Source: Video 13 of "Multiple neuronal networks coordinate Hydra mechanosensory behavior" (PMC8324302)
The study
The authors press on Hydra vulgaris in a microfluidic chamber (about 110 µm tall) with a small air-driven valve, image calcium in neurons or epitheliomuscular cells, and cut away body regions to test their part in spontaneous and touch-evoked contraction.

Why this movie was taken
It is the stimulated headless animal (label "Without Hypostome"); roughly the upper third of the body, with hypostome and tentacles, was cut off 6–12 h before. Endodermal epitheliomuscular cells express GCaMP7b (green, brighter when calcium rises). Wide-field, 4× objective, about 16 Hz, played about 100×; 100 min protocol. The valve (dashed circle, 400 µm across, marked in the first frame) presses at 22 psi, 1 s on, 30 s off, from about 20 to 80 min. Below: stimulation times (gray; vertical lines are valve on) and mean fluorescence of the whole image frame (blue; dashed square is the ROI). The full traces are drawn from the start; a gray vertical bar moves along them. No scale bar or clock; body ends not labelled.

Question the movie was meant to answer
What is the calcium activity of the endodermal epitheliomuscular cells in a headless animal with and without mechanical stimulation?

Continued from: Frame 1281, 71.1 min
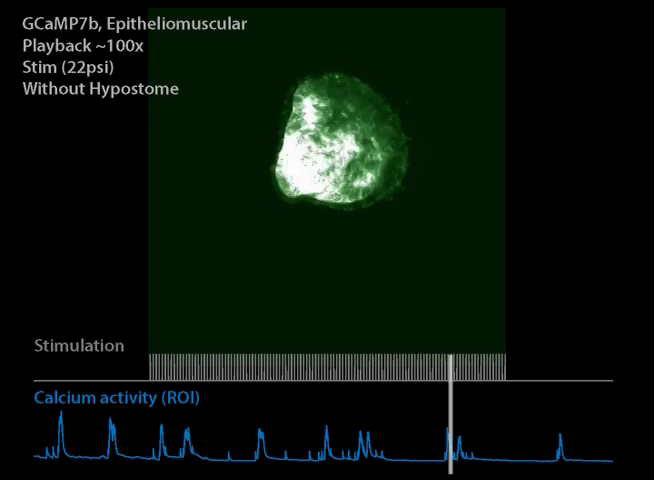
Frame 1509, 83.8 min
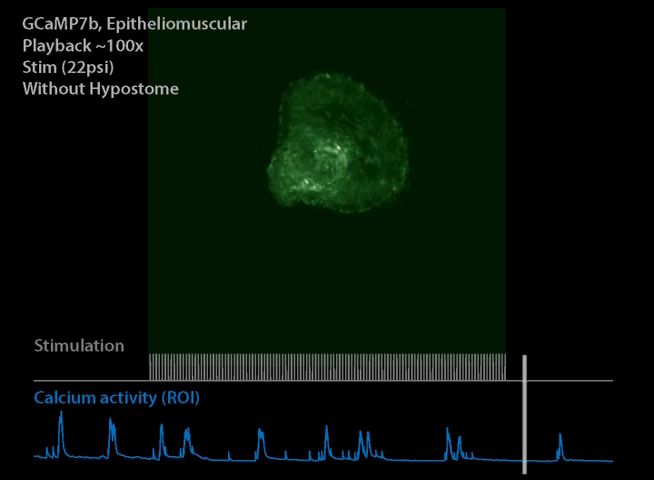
The headless animal completes its eighth burst as several discharges, then relaxes into quiet that continues after pressing stops. The 71.1 min flash had fallen by 71.3 min and was only a prepulse. By 71.6 min endodermal GCaMP7b saturates the presumed foot half, the lobe is drawn in and the body domes. A second large discharge lasts from 73.3 to about 73.8 min. Shorter pulses at 72.7, 74.2 and 75.8 min ride on the decay, each within seconds of a press, as most brief pulses during pressing have been. Touch therefore probably evokes single pulses around a burst, when the sheet is excitable.

The signal ends at an oblique mid-body border as in the seventh burst, leaving the broad end dim. After 75.8 min the band along that border breaks up and fades over some 6 min. The lobe re-emerges from 77.4 min and the trunk turns angular, so relaxation again trails calcium. A faint speckled ring by 83.8 min may be the reopening gut's edge.

No pulse answers the last dozen presses, which end at about 81.7 min, and no rebound follows. Six bursts in about 60 min of pressing match the untouched rate of two in 20 min, so touch has not clearly raised burst frequency, though two baseline bursts are a thin comparison.

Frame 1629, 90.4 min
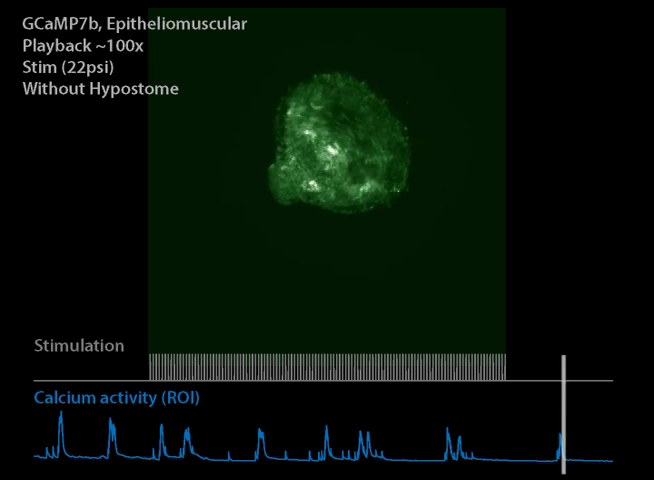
The headless animal stays quiet for minutes, then begins to build toward a ninth burst without touch, almost 9 min after the last press. No large discharge has come for roughly 17 min and not even a brief pulse since 75.8 min, the longest silence so far. It began under pressing and outlasted it, so neither pressing nor its removal clearly controls the timing of bursts.

Local activity continues during the quiet: GCaMP7b strengthens centrally around 86.0 min, then in small patches at mid-body and near the lobe by 89.3 min. From about 89.8 min these brighten and new islands join them on both flanks, so that by 90.4 min a scatter of active groups spans the foot half and mid-body while the lobe is still dim. This gradual recruitment differs from the abrupt discharges during pressing.

The angular trunk is rounding, the lobe is being drawn in and its junction is sharper, so shortening may already be starting while most of the endodermal sheet is dim. The unlabelled ectoderm could be contracting first, though weak endodermal activity could also contribute. The drawn peak lies just behind the cursor, but the tissue is still rising, so the trace runs ahead of the images here.

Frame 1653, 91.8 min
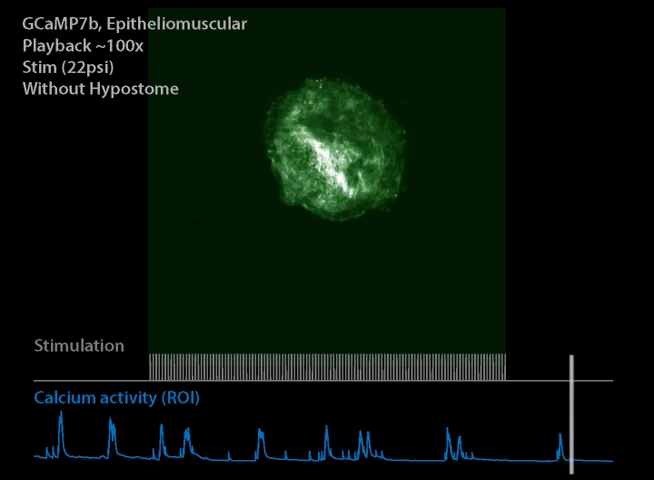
The headless animal fires its ninth burst in full, with no presses, and clears most of its calcium within a minute of the peak. From 90.4 min, GCaMP7b brightens across the presumed foot half over about 40 s and saturates by 91.1 min. This build-up is slower than the bursts during pressing, most of which reached saturation within one or two 13 s steps, perhaps because successive pulses add up or because no touch released it abruptly; one burst cannot decide. The early islands merge into the discharge, so local and whole-sheet activity are not always distinct. The lobe is drawn in as calcium climbs.

The signal again weakens past mid-body, and decay leaves the familiar oblique band by 91.8 min while the body stays round. The same border and the same order of clearance with and without touch suggest that intrinsic tissue properties shape them, not the valve.

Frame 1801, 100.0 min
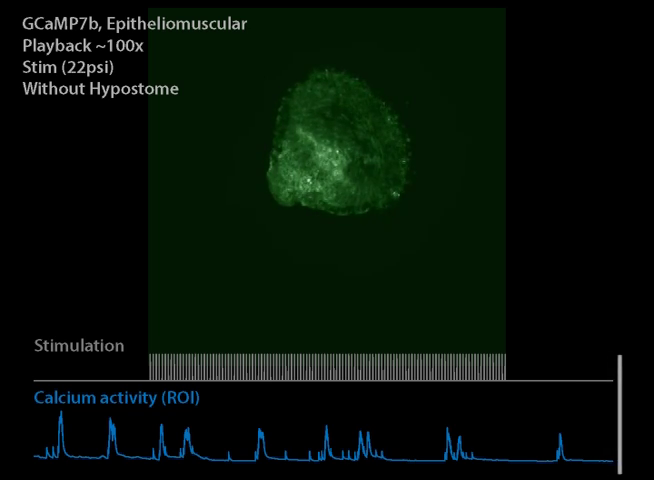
The headless animal clears its ninth burst and starts to re-extend, ending the recording in quiet. The oblique band again holds calcium longest: GCaMP7b shrinks to a mid-body cluster by 93.2 min, then to islands shifted along the old band at 94.5 min, and is nearly uniform by 95.9 min. Staying high this long suggests prolonged local activity or slow clearance rather than renewed firing. Shape trails as before, with the lobe bulging out from about 95.9 min and the trunk turning angular by 100.0 min.

Even at rest, the presumed foot half is now about half as bright again as the broad end, with a border close to the band's course. At the start the broad end was the brighter one, so this is a change in the tissue rather than fixed expression. General bleaching is unlikely, because the resting foot half is about as bright as before. An untouched headless animal in this study also loses signal at its broad end, so pressing is not required for it.

One burst in about 18 min without touch, against six in about 62 min with it, fits spontaneous firing without the head. No brief pulse has appeared since 75.8 min, whereas many accompanied the pressing.

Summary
This headless Hydra works as a tube of contractile epithelium whose endodermal muscle sheet fires at three scales: large bursts, brief single pulses and slow local patches. GCaMP7b showed nine bursts: two before pressing (about 5 and 13–14 min), six during it (about 22, 26, 39, 50, 57 and 71–73 min) and one after (about 91 min). Most rose within 10–30 s, usually strongest in the presumed foot half, where the lobe was drawn in as the body domed. Remaining neurons probably trigger them and ectodermal muscle probably shortens the body, but neither was imaged.

Between and around bursts the foot half also flashed for less than about 13 s, as at 20.7, 43.6 and 54.4 min, often with a small shortening. Slower patches brightened for minutes without recruiting the sheet. After bursts, calcium cleared foot half first, often leaving a mid-body band; re-extension came minutes later. The animal ended quiet at 100 min.

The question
Without stimulation, the sheet shows recurrent bursts, slow patches and few brief pulses: two before the first burst (2.2 and 3.3 min) and none after pressing ended. With stimulation, bursts continue at a similar rate (six in about 62 min, against three in about 38 min), but brief pulses become common: at least 14. All 14 fell in the first 9 s of the 31 s valve cycle, far more tightly than random timing predicts. So touch probably evokes single pulses, though only about one press in eight does so, and none from 60.3 to 70.9 min. An untouched headless animal in this study showed one such pulse in 100 min and a similar slowing of bursts, while peduncle neurons of a pressed headless animal also fired in step with the valve. Each burst during pressing was first seen within 13 s of a press, but frames 13 s apart and six bursts cannot show that touch triggered them.

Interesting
1. The headless body answers touch with single pulses but only at times, often near bursts (49.8, 54.4, 71.1 and 75.8 min). Excitability may gate the response. The timing link is strong in this one animal; the gating is a guess. Test: press at random intervals and measure response against time since the last burst while imaging peduncle neurons.

2. The broad end drops out. Early bursts lit it almost as strongly as the foot half, late ones about half as much, and its resting signal fell to about 40% while the foot half's held. General bleaching and touch do not explain this, since the untouched animal shows it too. Wound-related loss of expression, coupling or thickness could. Test: co-express a calcium-insensitive reporter and mark the cut end.

3. The body stays domed for minutes after calcium falls (25.8 min), and its outline grew by nearly a fifth over the recording. Hydra constantly takes up water from its medium (PMC10942621), so re-extension may rest on gut refilling as well as elastic recoil, and a mouthless body may swell. The lag and growth are measured, their causes are not. Test: image both layers while measuring gut pressure in media of different osmolarity.

